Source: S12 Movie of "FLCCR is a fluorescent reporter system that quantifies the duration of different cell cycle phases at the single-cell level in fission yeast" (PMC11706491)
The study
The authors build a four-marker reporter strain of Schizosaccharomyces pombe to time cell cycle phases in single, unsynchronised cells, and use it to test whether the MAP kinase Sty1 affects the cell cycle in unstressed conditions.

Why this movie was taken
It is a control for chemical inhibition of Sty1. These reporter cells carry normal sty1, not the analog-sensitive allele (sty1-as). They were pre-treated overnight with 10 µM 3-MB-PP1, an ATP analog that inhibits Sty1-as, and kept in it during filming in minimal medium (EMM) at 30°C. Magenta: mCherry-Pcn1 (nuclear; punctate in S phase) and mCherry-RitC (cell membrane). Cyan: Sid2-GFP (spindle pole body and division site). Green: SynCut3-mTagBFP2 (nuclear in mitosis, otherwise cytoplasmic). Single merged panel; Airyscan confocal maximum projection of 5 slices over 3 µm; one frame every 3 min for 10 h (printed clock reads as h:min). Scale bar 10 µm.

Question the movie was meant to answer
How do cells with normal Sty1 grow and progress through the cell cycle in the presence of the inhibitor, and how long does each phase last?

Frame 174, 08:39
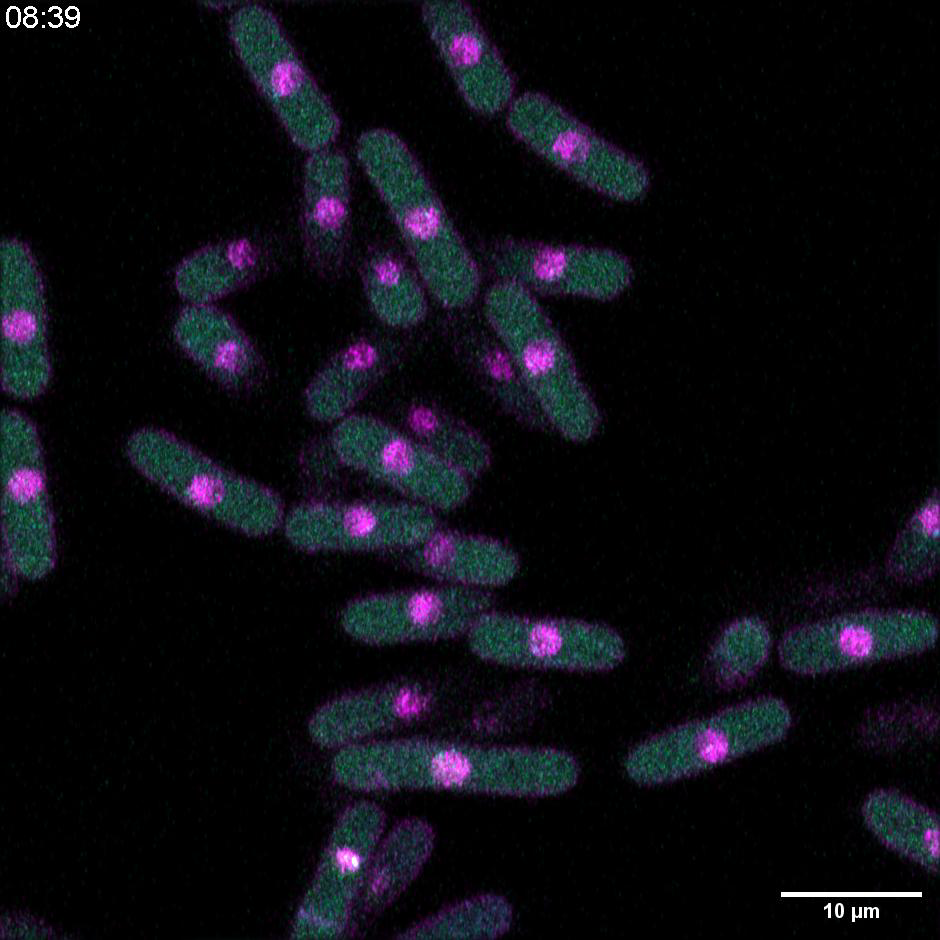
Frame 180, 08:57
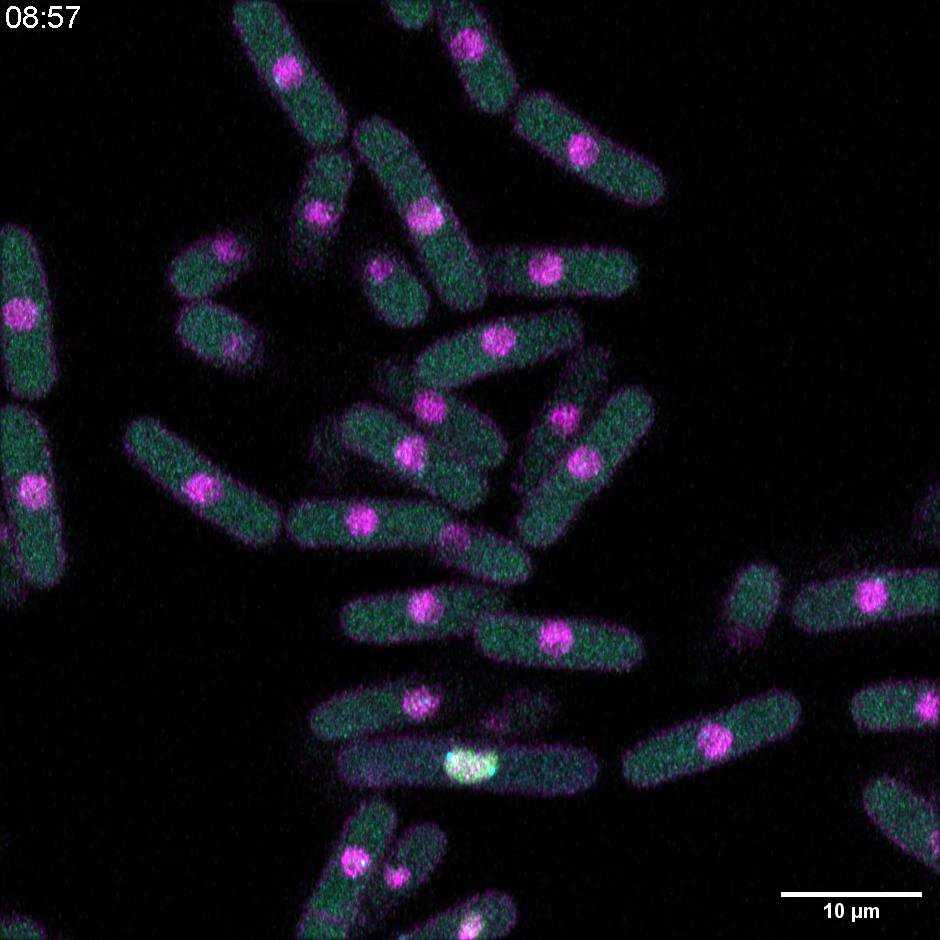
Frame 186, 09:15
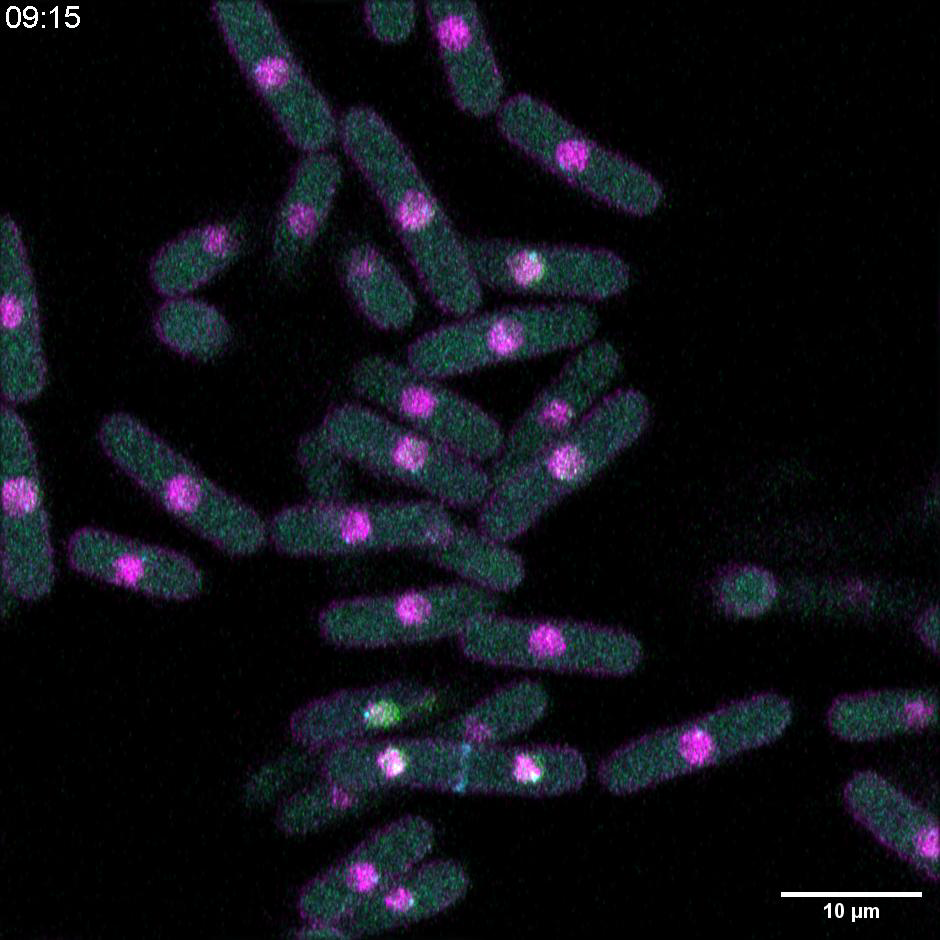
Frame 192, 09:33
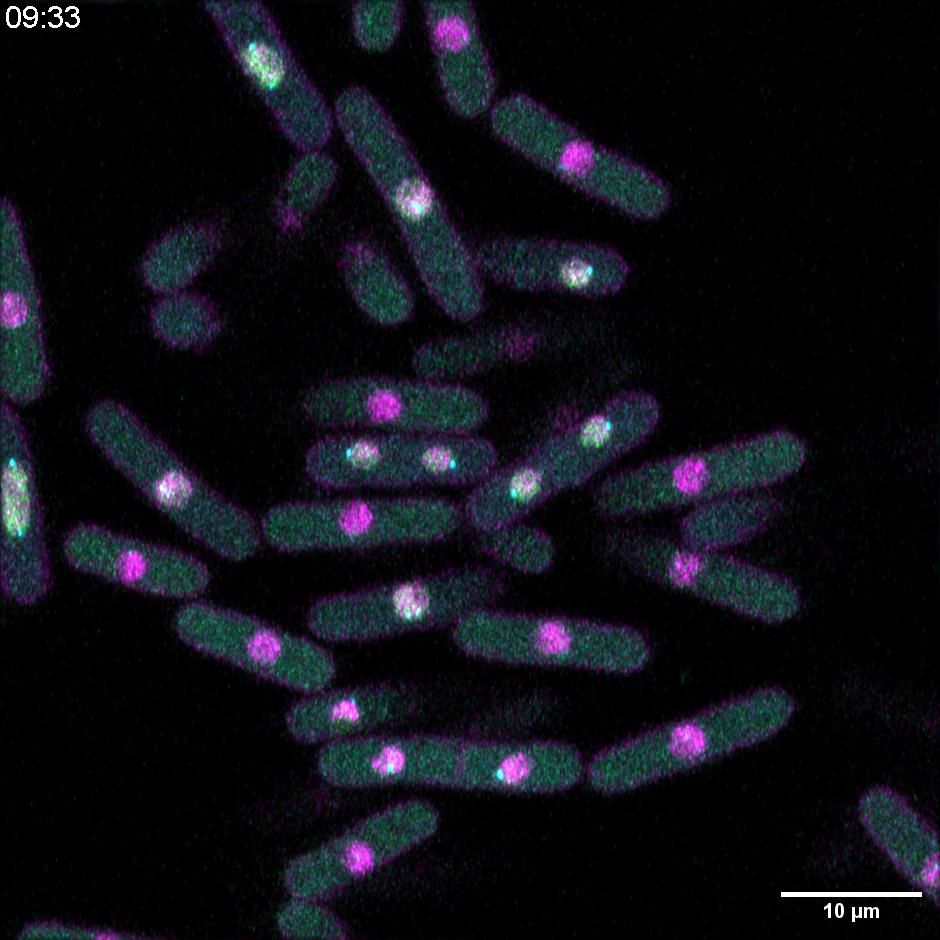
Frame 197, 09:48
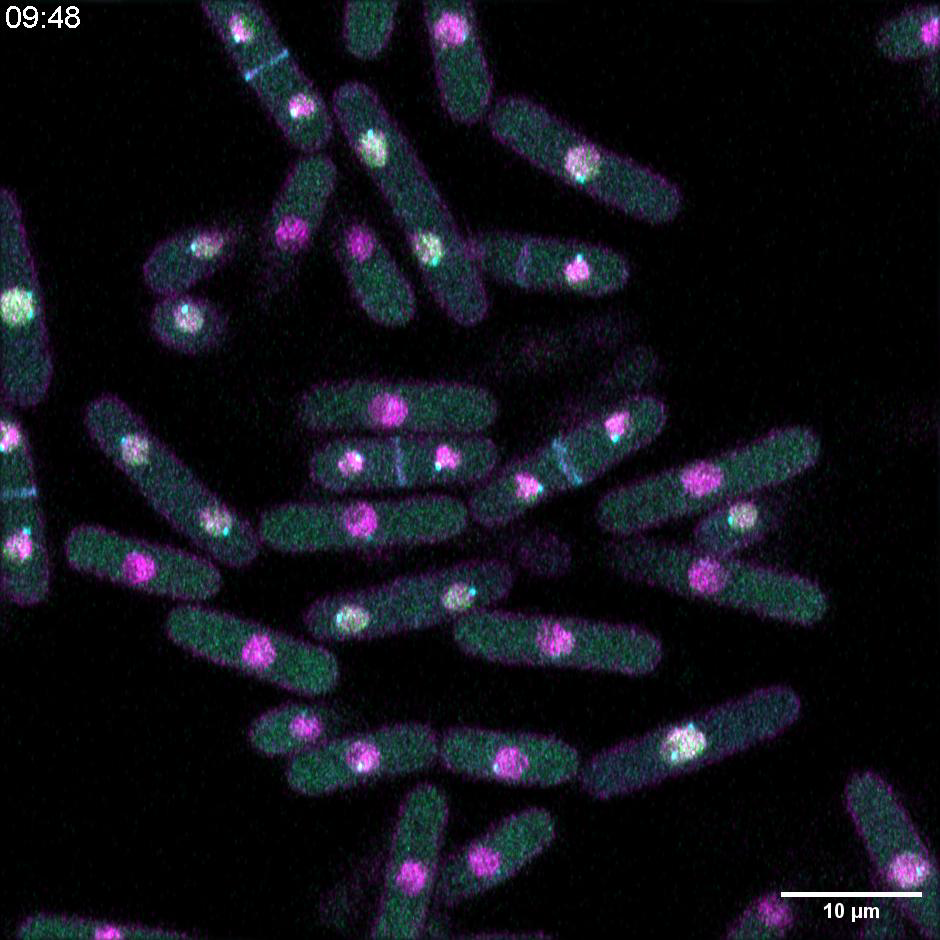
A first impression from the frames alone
A very long cell lingers with partly nuclear SynCut3 while its shorter likely sister commits first. The long cell's nucleus already looks SynCut3-enriched at about 08:57-09:06. Its cytoplasm stays SynCut3-rich and its nucleus stretches only at about 09:42, when it is near 19 µm by my estimate from the scale bar. Its likely sister, near 16 µm, shows only a modest rise at 09:15, yet has a full nucleus by 09:24 and parted nuclei by 09:33. The first cell to show the signal is thus not the first to commit. This suggests a plateau of intermediate Cdk1 output, not one fixed ramp. Established: Wee1/Cdc25 feedback makes mitotic entry switch-like. Inference: the cell sits below threshold for tens of minutes despite ample size, or the reporter responds to another kinase, phosphatase or import change before full commitment.

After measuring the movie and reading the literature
Partial mitotic signal precedes commitment in some cells
In 27 of 182 fission yeast divisions a reporter of the mitotic kinase was already partly on well before the cell entered mitosis, and one cell stayed at a nearly steady partial level for about 27 minutes while it kept growing; why it waited was not tested.

Cause is untested here: no second Cdk1 sensor, no T19 mutant, and too few cdc25-22 events (5). A flat stretch was tested in one cell only.

Fission yeast cells announce mitosis by moving SynCut3 from cytoplasm to nucleus. The first reader saw a very long cell in which this move seemed to stall while a shorter likely sister started later and divided first. The pixels bear this out. In the long cell the nuclear/cytoplasmic ratio leaves its baseline of 1.6 at about frame 173, averages 2.6 over frames 181-190 with no significant slope, and then quadruples within three frames. Nuclear Pcn1 and cytoplasmic SynCut3 stay steady, so focus is not the cause. The cell lengthened from 15.3 to 18.1 µm between frames 180 and 192, and Sid2 brightened only at frames 193-195, so by these signs it had not entered mitosis. The likely sister rose later and committed five frames sooner; its identity across a rotation is probable, not proven.

The early rise is not unique to this cell. Shoulders meeting two criteria occur in 27 of 182 mitoses and 0 of 165 mid-G2 windows, in all six movies, and as often without inhibitor (13/94) as with it (11/66, p=0.66). Ramps therefore differ between cells: the median here is 11 min above 1.5 times baseline, this cell 35 min. But shoulder height forms one peak with a tail, not two groups, which speaks against a distinct holding state, and this cell's level is matched or exceeded by several others.

Size matters little or is confounded. Shoulder height rises with length at commitment (rho 0.24, n=96), but equally with length 33 min earlier (rho 0.25); only one of four movies is significant alone. Longer cells may ramp longer, or waiting may lengthen cells.

The interpretation is partly supported. A slow rise followed by a switch is already reported with this reporter (PMC12310531), and wild-type Cdk activation is described as on or off (PMC8248981). The source paper's averages already show a rise before the M box, and its doubling threshold counts this plateau as G2; Fig 5 and S5 Fig, which show this experiment, show no single traces. What is left as new is modest: a counted spread in the early level and one cell that stayed partly on for about half an hour.

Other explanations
1. Size sets it (long cells have longer ramps): about 15%. For: in 96 events of four sty1+ movies shoulder height rises with length at commitment (rho 0.24, p=0.019) and equally with length 33 min before (rho 0.25, p=0.016); shoulder cells (n=18) were longer both at commitment (15.6 against 15.2 µm, p=0.027) and 33 min earlier (14.1 against 13.2). Against: weak; by movie only S8 is significant (rho 0.45, p=0.04), S11 shows none (0.05), main 0.23, p=0.34. Nuclear area: pooled rho 0.16, p=0.03. Waiting also makes cells longer, so cause and effect are not separated.
2. Reporter-specific cause (phosphatase, other kinase, import): about 15%. Not testable here.
3. Off-target inhibitor effect: about 3%. 11/66 with inhibitor against 13/94 without, Fisher p=0.66.
4. Focus, tilt or unmixing artefact: about 2% for the long cell. It probably inflates the frame-157 neighbour (cytoplasm 0.66 of baseline), and other automatic events were not each checked by eye.
5. Damage or replication checkpoint delay in single cells: not tested; Pcn1 puncta not measured. It would explain the wait without excluding the main reading.

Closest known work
Nearest, opened (passages): PMC12310531 (Nature 2025). Fission yeast Cdk activity rises gradually through G2 and then switches to a rapid rise; SynCut3 (CytCDK) shows the gradual-to-rapid change too, and a more sensitive version shows an earlier rise. Same: reporter and two phases. Left as new: only the counted cell-to-cell spread in the early level (27 of 182) and one cell's 27 min near-steady stretch; I saw neither in the passages read.
Opened (passages): PMC8248981 (eLife 2021). Introduces synCut3, shows single-cell Cut3 N/C traces coloured by size (Fig 1i), size-dependent activation, and on/off bistability with wild-type Cdk. Its clear on/off finding speaks against a stable intermediate. I did not view its figures, whose single traces may show similar shoulders.
Abstracts only: PMC6488275 (noisy cyclin B makes entry probabilistic with size), PMC12440626 (Cdc13 export before mitosis), PMC12749991 (phosphatases set Cdk-site timing in G2).

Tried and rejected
Nuclear area as a size proxy: weak. Component-based length merged touching cells; replaced by ray lengths with a central-nucleus filter, which still fails for some cells. Inhibitor effect on shoulder frequency: none. A holding state as a separate group: no second peak in the histogram. Literature searches for an intermediate plateau or delayed commitment found no direct match, but cover only titles and abstracts of open papers.

